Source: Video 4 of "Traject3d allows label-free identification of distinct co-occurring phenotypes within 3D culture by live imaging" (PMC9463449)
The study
The authors grow human PC3 prostate cancer cells and derived sublines from single cells in 3D culture (thin Matrigel coating, low-percentage Matrigel medium), image them label-free every hour for days, and track each object. Software sorts objects into lettered states (A-P) by size, shape and movement, then groups tracked objects by their sequence of states into numbered 'trajectories'.

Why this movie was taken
It animates the data for one group, trajectory 4. Clock at lower left, 1 to 96 h. Panels from left: (1) motif, letter height giving the proportion of each state per 12-h interval; (2) map of states (principal components of mean features), with representative outlines, lines for transitions between states, circles for staying in a state, greyscale for proportion; (3) phase-contrast crop of one computationally chosen representative spheroid, outline coloured by its current state; (4) Area (red), Displacement (green) and DistanceTraveled (blue) against frame number. There is no fluorescent marker. The subline or treatment of this spheroid and the crop's scale are not stated.

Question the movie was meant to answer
How do state, size, shape and movement behave over time in this trajectory?

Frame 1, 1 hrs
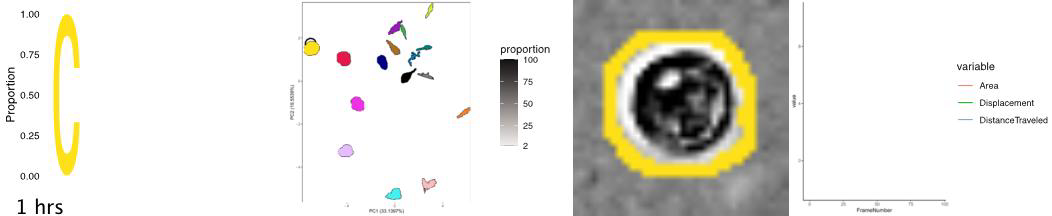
PC3 cells are metastatic prostate carcinoma cells. In this culture they sit on a thin Matrigel layer, bathed in dilute Matrigel, so they meet laminin and collagen IV through integrins while holding neighbours through cell-cell adhesions. In such cultures, cortical actomyosin tension and cell cohesion generally favour a compact round body, whereas Rac-driven protrusion and matrix adhesion favour spreading, elongation and invasion; proliferation enlarges the structure. The experiment asks how that balance plays out over four days in one recurring behaviour, trajectory 4, by following state, size, shape and movement.

At 1 h the representative object is rounded and has no visible protrusions. Its smooth, nearly circular edge and strong phase halo indicate a thick body that has not flattened onto the matrix, as expected if cortical tension dominates and adhesion is still weak. The mottled interior could be one cell's organelles or a few packed cells; without a scale or nuclear marker I cannot tell, though a single cell or very small cluster is likely this early. The motif contains only state C, and the map places it at the round end, far from the spindle-shaped states, so the group starts uniformly round. The size and movement plot is still empty, so growth and motility cannot yet be judged.

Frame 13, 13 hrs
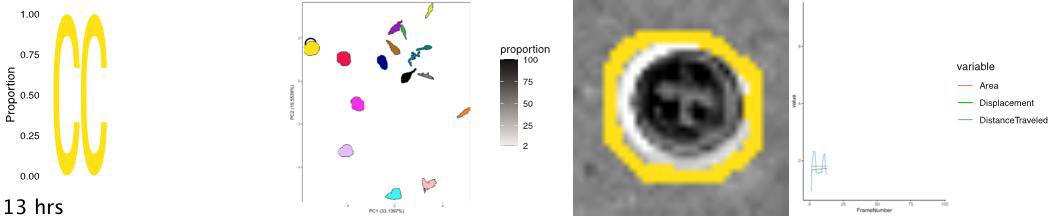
The spheroid holds its rounded form for these 12 hours: it neither spreads nor sends out a visible protrusion, and its outline stays smooth and haloed. Cortical tension therefore probably still outweighs protrusion and matrix adhesion. The whole group behaves alike, since the second motif interval is again entirely state C and the map shows only persistence in that state.

The body is not inert. Its internal light and dark patches are rearranged at each look while the rim stays put, which fits organelle movement, shifting cells or rotation of the whole body, although focus drift could contribute and the images cannot separate these. DistanceTraveled rises in two brief peaks, near 3 h and near 11 h, while Displacement stays nearly flat. Other trajectory groups show the same two peaks at the same hours, so a shift of the plate or of image registration explains them better than cell movement, and they are no evidence of motility.

The area enclosed by the outline is only about 6% larger than in the first hours, within its hour-to-hour scatter, so growth is not yet clear. That is unsurprising because PC3 cells typically take a day or more to double.

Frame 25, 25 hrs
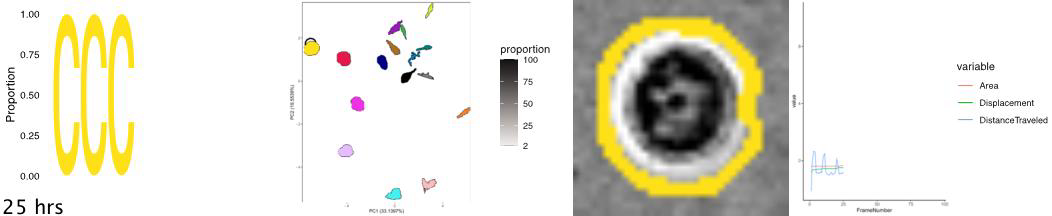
The spheroid keeps its compact, round state through the first day but is slowly enlarging. By 20-25 h its outline encloses about a fifth more area than in the first 6 hours, whereas the plotted Area barely moves because its axis is compressed and the trace appears to summarise the group. Cell growth would do this. However, the dark body narrows inside a wider halo from about 15 to 23 h, so a change of focus or a taller, rounder body probably adds to it, and I cannot claim a division. The third motif interval is again all state C, so the group has still not begun to spread or invade.

Small dark irregularities appear at the body's edge around 15-17 h, and at another site at about 20-25 h, but none lengthens into a lasting protrusion. They may be blebs or cells shifting at the surface, which cortical tension and cohesion would pull back, though focus changes could produce them too.

Inside, one round dark spot with a pale surround keeps its place near the centre from 14 to 20 h while the patches around it change. A vacuole, dense inclusion or nucleus could look like this, and sustained rotation is not supported. DistanceTraveled shows a third, lower peak near 20 h that other trajectory groups share, so it is not cell movement.

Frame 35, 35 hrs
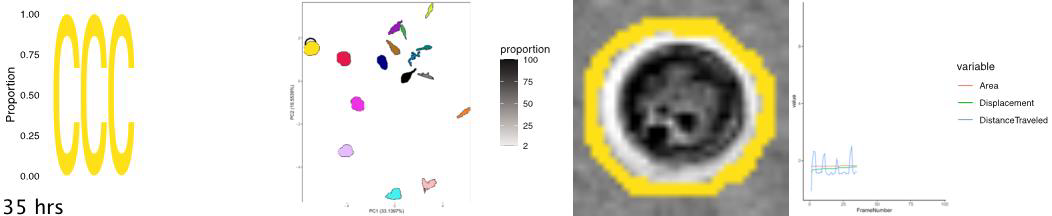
The spheroid stays in state C and goes on enlarging without giving up its round form. The dark body, narrowed around 15-23 h, is broad again from 26 h, and by 30-35 h the outline encloses about a third more area than in the first 6 hours, with a marked step after 30 h. Cell growth, perhaps with division, under a still cohesive, tense cortex would do this; slight flattening or defocus could contribute, and the compressed Area trace shows little of it.

A thin second rim, already seen faintly on this flank around 11-14 h, runs along it again from 26 h and has faded by 35 h. Because it returns in the same place, an optical fringe is at least as likely as a bleb or cytoplasmic lip; no invasive protrusion follows. Compact dark bodies persist inside but shift, ending as an eccentric cluster. They may be vacuoles, dense debris or cell parts, so I cannot count cells from them.

DistanceTraveled peaks again near 31 h while Displacement stays nearly flat. Other trajectory groups peak in the same hour, so this is a plate or registration shift and not migration.

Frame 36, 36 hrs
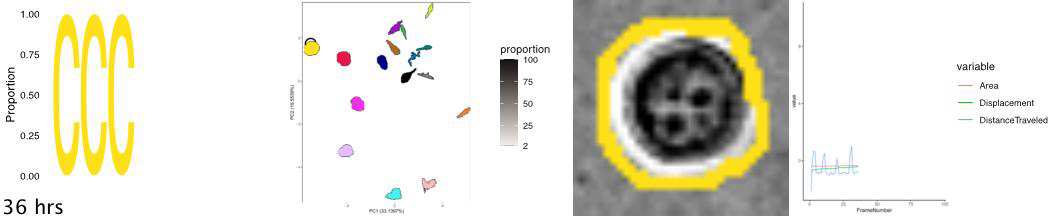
The spheroid remains in state C, with its cohesive surface locally disturbed. At 36 h a notch indents one flank, with a bright, rounded shoulder beside it, and the outline follows it. Shallow indents of similar size were already present at the outline at 25 and 28-30 h, so this is a recurrence and not a first break in the surface. A surface cell bulging or rounding up, or a large bleb, could do this within an hour, as could the outline cutting across the second rim; nothing tapers into the matrix, so invasion is not indicated.

Inside, the eccentric dark bodies of 35 h give way to several rounded dark spots with paler surrounds. These could be packed cells or vacuoles, but a grey band now also lies inside the halo on the opposite flank, and the outlined area falls by about a tenth from 35 h. No body shrinks and rearranges that much in an hour without other sign, so a focal shift probably contributes, 35 h was probably an overestimate, and I would not infer division.

Displacement stays nearly flat and DistanceTraveled remains low after 31 h, so no migration accompanies the change.

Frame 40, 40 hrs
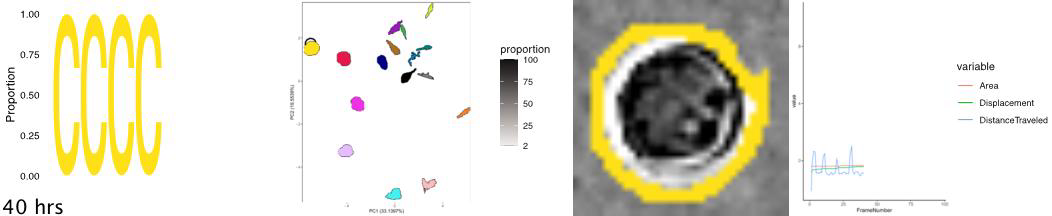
The spheroid's contents shift directionally for the first time, while the cohesive body stays round and in state C. Between 36 and 39 h the dark bodies move together from the centre to the flank that carried the notch. They then stay near that rim at 40 h, leaving a smoother grey interior behind. Rolling of the whole body could carry surface features to the edge like this, as could vacuoles or cells moving to one side. The sequence is short and focus is uncertain, so polarity or coordinated rotation is only a possibility.

The notch seen at 36 h is gone by 37 h, which favours a transient bleb or focus effect over a lasting bulge. A thin inner rim persists along that flank, and the outline juts out there again at 39-40 h, but no tapered protrusion is visible.

The fourth motif interval is all C. Area and Displacement remain nearly flat and DistanceTraveled low, so internal movement occurs without measurable migration or clear growth.

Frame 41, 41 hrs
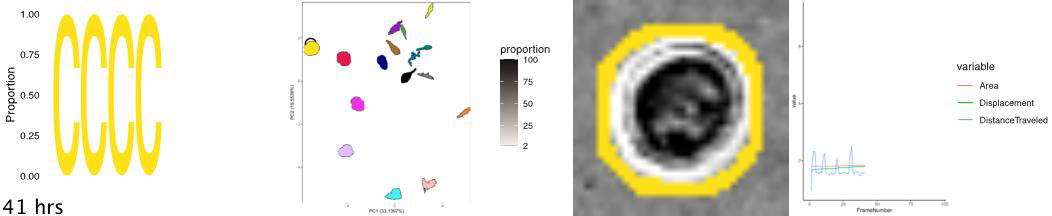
The spheroid keeps its round, cohesive form, and the surface irregularity of the last two hours does not develop into a protrusion. The outward jut at the flank is gone and the outline is again nearly symmetrical, so cortical tension and cell-cell cohesion probably still dominate. If the jut was a bleb, it has retracted; it may equally have been a focus-dependent fringe.

The contents are rearranged within this single hour. The dark bodies beside that flank are no longer recognisable there, and a broad dark mass now lies against a neighbouring part of the rim, with paler patches inward of it. Rolling or cell rearrangement could do this, but the dark body also looks narrower inside a thicker, doubled halo, which points to a focal change rather than true compaction. This weakens my earlier suggestion of polarity or coordinated rotation.

The object remains in state C. Area and Displacement stay nearly flat, so neither real shrinkage nor migration is supported.

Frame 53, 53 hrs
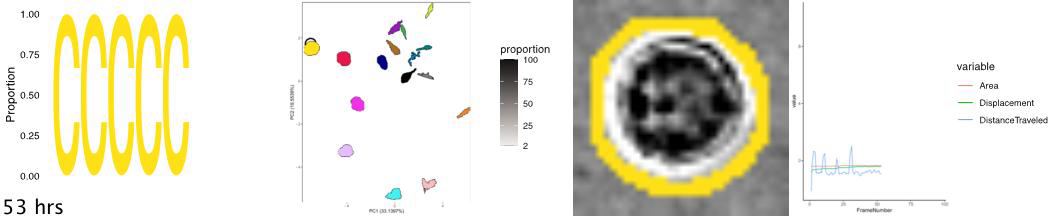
The spheroid stays compact and in state C past two days, but its contents now show the clearest ordered movement so far. The dark mass at the rim at 41 h shifts step by step around the periphery through about a quarter turn. It slows after 49 h, while another dark body stays near the centre from 43 h. Slow rotation could do this, as could a cell or vacuole moving inside a stable cortex. The doubled rim keeps recurring on one flank instead of travelling too, so whole-body rotation is unproven, though more plausible than I judged at 41 h.

On that same flank a dark, blunt point appears at 49-51 h and shows again at 53 h, reaching into the halo without crossing it. A bleb or a surface cell pushing out would fit; it does not turn with the contents, so it belongs to a fixed site at the surface or to the optics there.

The outlined area is about 7% larger than at 41 h, while the dark body swings hourly by more than that, so growth since 36 h is modest at most. The fifth motif interval is again all C, so the group neither spreads nor invades. DistanceTraveled shows no large peak after 31 h.

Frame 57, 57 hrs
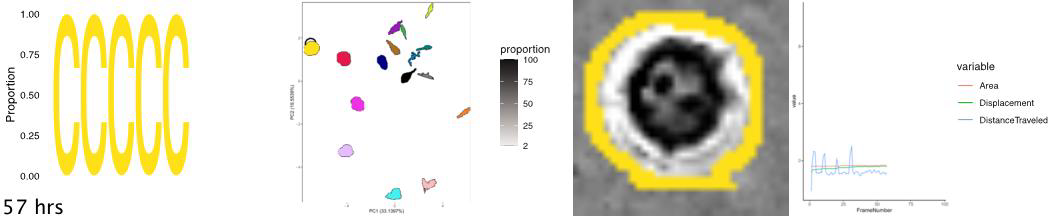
The spheroid keeps its compact, cohesive form in state C while its contents go on turning in the same direction as before. Between 53 and 57 h the interior pattern, inner and outer parts together, shifts by about 40 degrees, and the dark bodies inside one flank move along it in step. That fits slow rotation of the contents better than one vacuole or cell part moving alone. The edge does not turn with them: the blunt point on the opposite flank shows again at 55-56 h at nearly the bearing it had at 50 h, and the doubled rim stays on its own flank. The contents therefore seem to move within a stationary surface, unless the rim and point are partly optical.

The sharpest change comes between 56 and 57 h. A dark body separates from the rim as a round spot with a paler surround, a second dark patch appears nearer the opposite side, and the doubled rim disappears. Small points roughen the edge and the outline gains a short spur, but the spur encloses no visible cell extension, so invasion is not supported. The dark mass narrows within a broader halo while the outlined area is unchanged, suggesting refocusing or slight tilting more than compaction. Displacement and DistanceTraveled show no matching migration.

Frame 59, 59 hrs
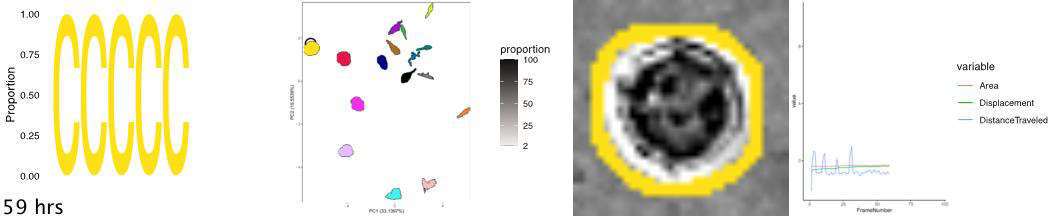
The spheroid keeps its cohesive round form in state C while the turning of its contents dies away and its edge becomes rougher and more layered. The interior shifts only a little further between 57 and 58 h and is then nearly still; the round dark spot and the bright patch beside it stay almost in place, while the second dark patch changes shape near the centre. A persistent vacuole, dense inclusion or cell part would look like this, but nothing identifies a nucleus.

By 58 h the doubled rim is back along one flank, so its loss at 57 h was only temporary, and small dark points break up other parts of the edge. At 59 h two of these points, at opposite poles, hold their places while others come or go. Small blebs or surface cells shifting against one another could do this. The dark body also broadens into its halo with no matching enlargement of the outline, so refocusing probably contributes, and swelling or growth is not supported.

The outline's spur is gone by 58 h, leaving no extension behind, and Displacement stays nearly flat, so neither invasion nor net migration has begun.

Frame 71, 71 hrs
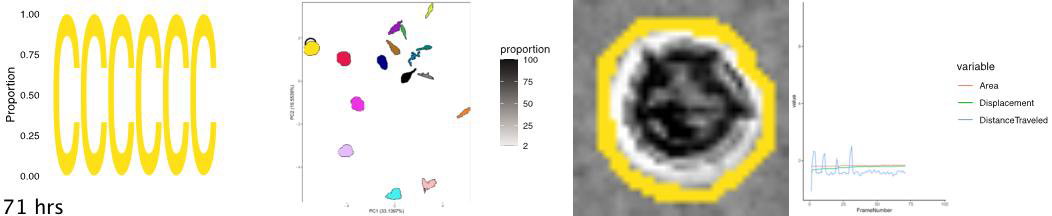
The spheroid stays cohesive and in state C, and its contents are redrawn without turning further. A pale cleft runs in from the rim at 61-63 h, by 65 h two shorter clefts flank a dark lobe, and at 69 h pale lines meet in a branching figure between rounded dark compartments. Borders between a few cells bulging against one another could produce this, which weakens a single inclusion as the whole explanation. Pale branching lines were already visible in the first hours, however, so they do not by themselves show that cells have multiplied. The outlined area is only about 40% above its starting value; if the body stays roughly spherical, its volume has risen by about two thirds, too little for many new full-sized cells. A few cells, or one or two cells with vacuoles, remain possible, and focus affects which borders show.

A blunt dark point stands out at 67 h and again at 70-71 h, on the flank that carried one at 50-56 h, and the outline widens there at 71 h. A surface cell or bleb pushing out repeatedly from one site could do this. The sixth motif interval is all C, and Displacement stays nearly flat with DistanceTraveled low, so there is no measurable invasion or migration.

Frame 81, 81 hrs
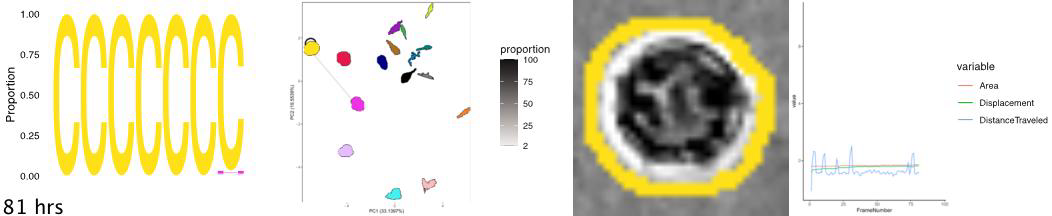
For the first time, the group is no longer uniform: in the seventh interval, about 3% leave state C. The map's new line leads to another rounded outline, not toward the spindle forms, so this minority is probably enlarging or loosening rather than invading. The representative spheroid itself stays in C and grows slightly: its outline encloses about 7% more at 76-81 h than at 66-71 h.

Pale branching borders recur between dark, rounded compartments in its interior from 73 to 81 h, again meeting in a Y at 81 h. They fit a few packed cells, though vacuoles could also divide the interior this way, changing focus alters which lines show, and I cannot count cells.

The blunt point seen at 71 h stays long at 72 h, is hidden or flattened at 73 h, is a low corner at 74 h and stands out again at 75-76 h. It reaches furthest at 78 h and is shorter from 79 h. One site thus keeps pushing out and being pulled back, as a surface cell or recurrent bleb would; it stays blunt and never outgrows the outline, so invasion is not shown.

DistanceTraveled peaks near 73 and 77 h while Displacement stays nearly flat. Other trajectory groups peak in the same hours, so these are plate or registration shifts, not migration.

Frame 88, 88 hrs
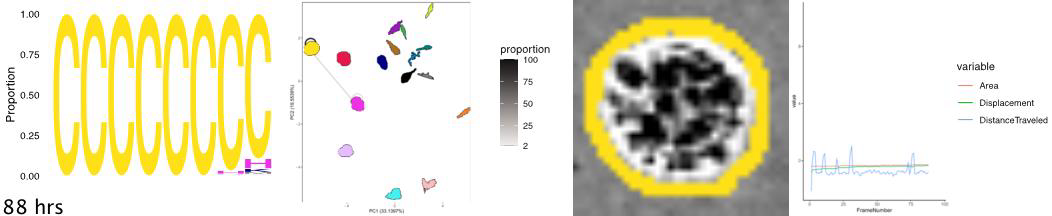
The spheroid's smooth, cohesive surface breaks down abruptly, the largest change so far. At 83-84 h it is still a compact body with a continuous rim, but by 85 h the edge is scalloped. By 86 h the whole body has split into high-contrast dark lumps separated by bright gaps. Dark lobes radiate at 87 h, and at 88 h a rounded one sits apart near the rim. The fine contrast inside rises by about half within two to three hours and stays high. Spheroids representing other trajectories show no such jump at these hours, so a plate-wide focus change does not explain it.

Widespread blebbing and fragmentation, as in apoptosis, would fit this speed and simultaneity. Cells rounding up and losing cohesion also could, and without a death marker I cannot decide. The lobes stay blunt and inside a nearly unchanged outline, so invasion is not supported.

The classifier still calls it C, and Area and Displacement remain nearly flat: these measures miss the internal change. In the eighth interval more of the group leaves C, roughly a tenth, a little over half of it for the same rounded neighbouring state.

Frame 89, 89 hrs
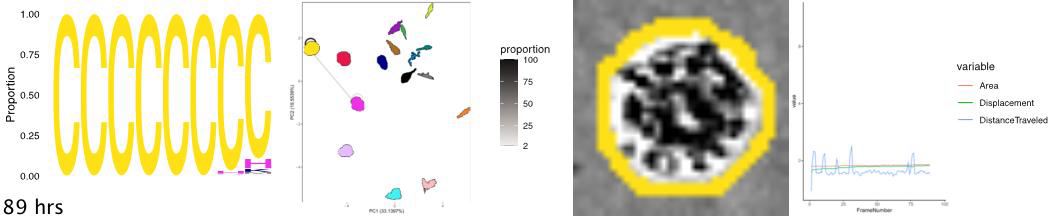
The spheroid remains broken up and is still turning over vigorously, rather than recovering its smooth cohesive surface or settling into inert debris. The rounded lobe that sat apart near the rim at 88 h is no longer recognisable. At 89 h smaller dark lobes scatter around that flank and the neighbouring edge, while the central lumps form a more connected dark mass around a bright gap. Blebs usually extend and retract within minutes, so near-complete replacement in an hour fits actomyosin-driven blebbing, as in apoptosis. Loosened cells or fragments tumbling would also fit, and focus may alter which lumps connect, so the denser centre is not evidence of re-compaction.

The lobes remain blunt and within an outline that changes only slightly. The object stays in C with Area and Displacement nearly flat, so this surface and internal activity produces neither measurable spreading nor migration.

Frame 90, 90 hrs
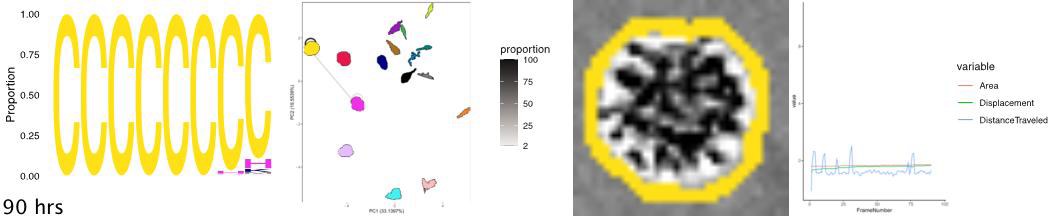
The spheroid keeps reorganising without regaining a smooth surface. The bright central gap of 89 h is no longer recognisable, and the dense mass around it has opened into a network of dark struts with many smaller grey gaps. Blunt lobes now project from this network on most sides, whereas at 89 h small lobes were concentrated around one flank and its neighbouring edge. Blebbing that continues all over the surface would replace the pattern this completely in an hour, as would loosened cells or fragments tumbling. The loss of the denser centre supports the view that it was not re-compaction, though a focal shift could also change which gaps appear.

A narrow dark strand reaches the outline at one flank. One frame cannot show whether it is a protrusion, a bleb or debris, so I would not call it invasion. The outline is slightly broader, but Area stays nearly flat, Displacement does too, and the object remains in C, so the disruption still brings no measurable spreading or migration.

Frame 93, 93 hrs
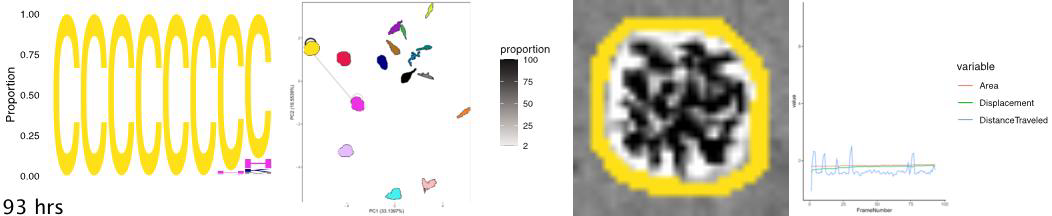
The spheroid stays in its broken-up, restless condition, neither re-sealing into a smooth body nor fading into inert debris. The narrow strand that reached the outline at 90 h is gone by 91 h, when a blunt lobe stands near the rim on a neighbouring flank; that lobe is also lost by 92 h. Such short lifetimes fit blebs or tumbling fragments better than invasive protrusions, which would be expected to lengthen along the matrix.

Inside, dark struts and pale gaps are redrawn every hour, with no common direction that would suggest rotation. Hourly images cannot follow individual blebs, and focus may change which gaps appear.

The disruption has now lasted about eight hours without clear shrinkage. That weakens one synchronous wave of apoptosis; cells dying at different times, or living cells that have loosened and keep blebbing, are both plausible. The spheroid remains in state C, with Area and Displacement nearly flat. DistanceTraveled is low apart from a small rise near 92 h that other trajectory groups share, so the turnover still produces no net migration.

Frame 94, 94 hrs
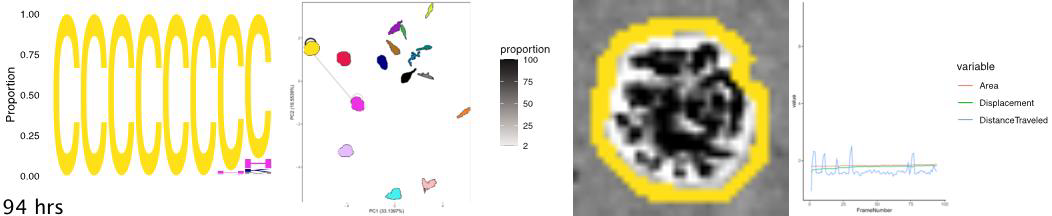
The spheroid's disruption becomes uneven in this hour: one flank takes on a rounded form while the rest stays fragmented. The even network of struts at 93 h gives way to a solid dark mass curving around a bright crescent. Beside it, a thin curved dark rim encloses a paler region with a dark spot inside. The outline is notched where this rim meets the edge. A large bleb, or a surface cell rounding up or swelling as it loosens from its neighbours, could produce this. A chance alignment of lobes or a focal shift could too, and one frame cannot show whether it lasts; the spot is not identifiable as a nucleus.

Small separate dark bodies are scattered along the opposite and neighbouring edges, which fits continuing blebbing or fragmentation. The denser mass resembles that of 89 h, which dispersed within an hour, so I would not read recovery into it. Nothing tapers outward, the object stays in C, and Area and Displacement remain nearly flat, so invasion and migration are still unsupported.

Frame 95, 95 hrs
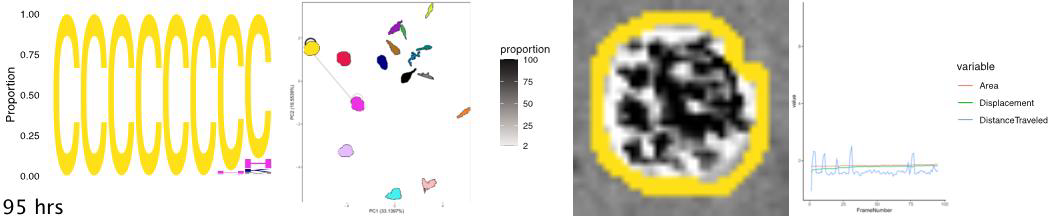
The spheroid stays unevenly broken up, but the rounded form at one flank does not last. The thin curved rim and the paler region with its dark spot are gone, replaced by dark lumps continuous with the central mass, and the bright crescent has shrunk to a small gap. A short-lived bleb, or a loosened cell shifting over its neighbours, fits better than a cell steadily swelling. The notch in the outline persists, so the edge there may still be uneven even though the structure beside it has been redrawn.

A dense mass is still present, now extending toward that flank, while a pale cleft separates it from larger blunt lumps on the opposite side. Unlike at 89 h, the mass has not dispersed within the hour. Some cells may therefore still cohere while others loosen or fragment, though focus could merge separate lobes. No smooth rim has re-formed and nothing tapers outward. The object stays in C, with Area and Displacement nearly flat.

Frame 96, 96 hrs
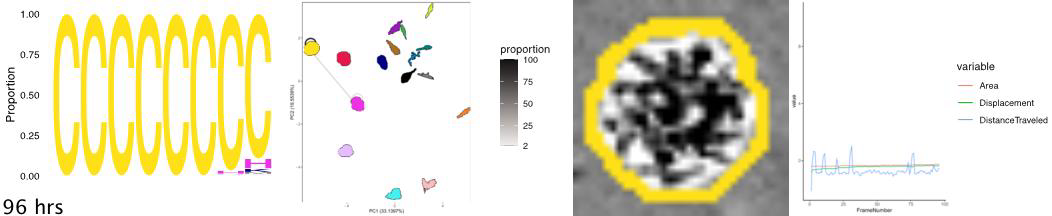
The spheroid ends the movie still broken up and still rearranging inside a roughly circular boundary. The dense mass of 95 h opens into curved dark struts around bright gaps, although one side remains dark. The pale cleft that set it apart from the opposite lumps is no longer recognisable. This weakens my 95 h suggestion of a still-cohesive group of cells beside loosened ones. Continued blebbing or tumbling of loosened cells or fragments fits better, though focus may decide which gaps show.

The notch has become about half as deep but still marks the same flank, and a similar shallow indent lies on the opposite side, so the edge remains slightly uneven. Blunt lobes reach toward the rim but none tapers beyond it.

Across 96 hours, trajectory 4 therefore describes persistent roundness with little net movement: the group's plotted Area and Displacement rise only slightly, and roughly a tenth of the group leaves C in the last interval. This spheroid itself ends with about 45% more outlined area than it began with, most of it gained by 35 h. Staying in C does not mean staying intact; whether the late breakup is death or loosening remains unresolved without a viability marker.

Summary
PC3 spheroid shape reflects a balance: cortical tension and cell-cell adhesion favour a compact round body, while protrusion and matrix adhesion favour spreading and invasion. In this movie the round side prevails for about 84 h. At 1 h the object is smooth, thick and haloed. It enlarges gradually from the first day, its outlined area rising by about a fifth by 25 h and a third by 30-35 h, then nearly levels off with a small further gain at 76-81 h; cell growth is the likely cause. Edge notches come and go. A blunt point pushes out repeatedly from one flank between about 49 and 79 h without becoming an invasive process. Pale branching borders at 61-81 h suggest a few packed cells, but similar lines occur in the first hours and the volume gain (under twofold if spherical) leaves little room for many. Between 84 and 86 h the smooth surface gives way to dark lumps and bright gaps, which are redrawn hourly until 96 h. Apoptotic blebbing or loss of cohesion could cause this; nothing here decides between them. Across the group, about 3% leave state C in the seventh interval and roughly a tenth in the eighth, a little over half of these for another rounded state.

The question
The movie answers this clearly for the group's state, but partly for size, shape and movement. Trajectory 4 is persistent roundness: all C through 72 h (1, 40 and 59 h frames), then a small minority leaves (90 and 96 h). The map links C mainly to one rounded state, not to the spindle forms. Area and Displacement rise only slightly on a compressed axis, although this spheroid's own outlined area rises by about 45%. The DistanceTraveled peaks near 3, 11, 20, 31, 73 and 77 h occur at the same hours in other trajectory groups, so they reflect plate or registration shifts; nearby debris also stays close to its original place beside the spheroid, so net migration is minimal. One spheroid cannot show the group's variability, and the 90 and 96 h frames show internal breakup that these measures miss.

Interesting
First, the spheroid breaks up internally while still classed as C. Late C may therefore mix intact and dying or loosened structures. I am confident of the change, since representatives of other trajectories show no such jump then, but not of its cause. PC3 cells mostly carry N-cadherin, only a few E-cadherin, and they lack alpha-catenin (PMC3554680), which may make their cohesion easy to lose. Caspase-3/7 and membrane-integrity dyes, N-cadherin staining, and an interior-texture measure across the group would test it.

Second, the broken-up body keeps rearranging for about ten hours without clear shrinkage. This could mean living, blebbing cells or staggered death; confidence is low. Imaging every minute with a membrane label, plus ROCK or caspase inhibition, would separate them, and washout would show whether cohesion recovers.

Third, the interior turns in one direction through roughly a third of a turn between 41 and 57 h, then stops, while the doubled rim and the blunt point keep their places. Contents rotating within a stationary surface would fit; confidence is moderate that the turn is real and low about its cause, because focus varies and the early steps are hard to follow. Confocal tracking of labelled nuclei, with beads in the matrix, would decide.

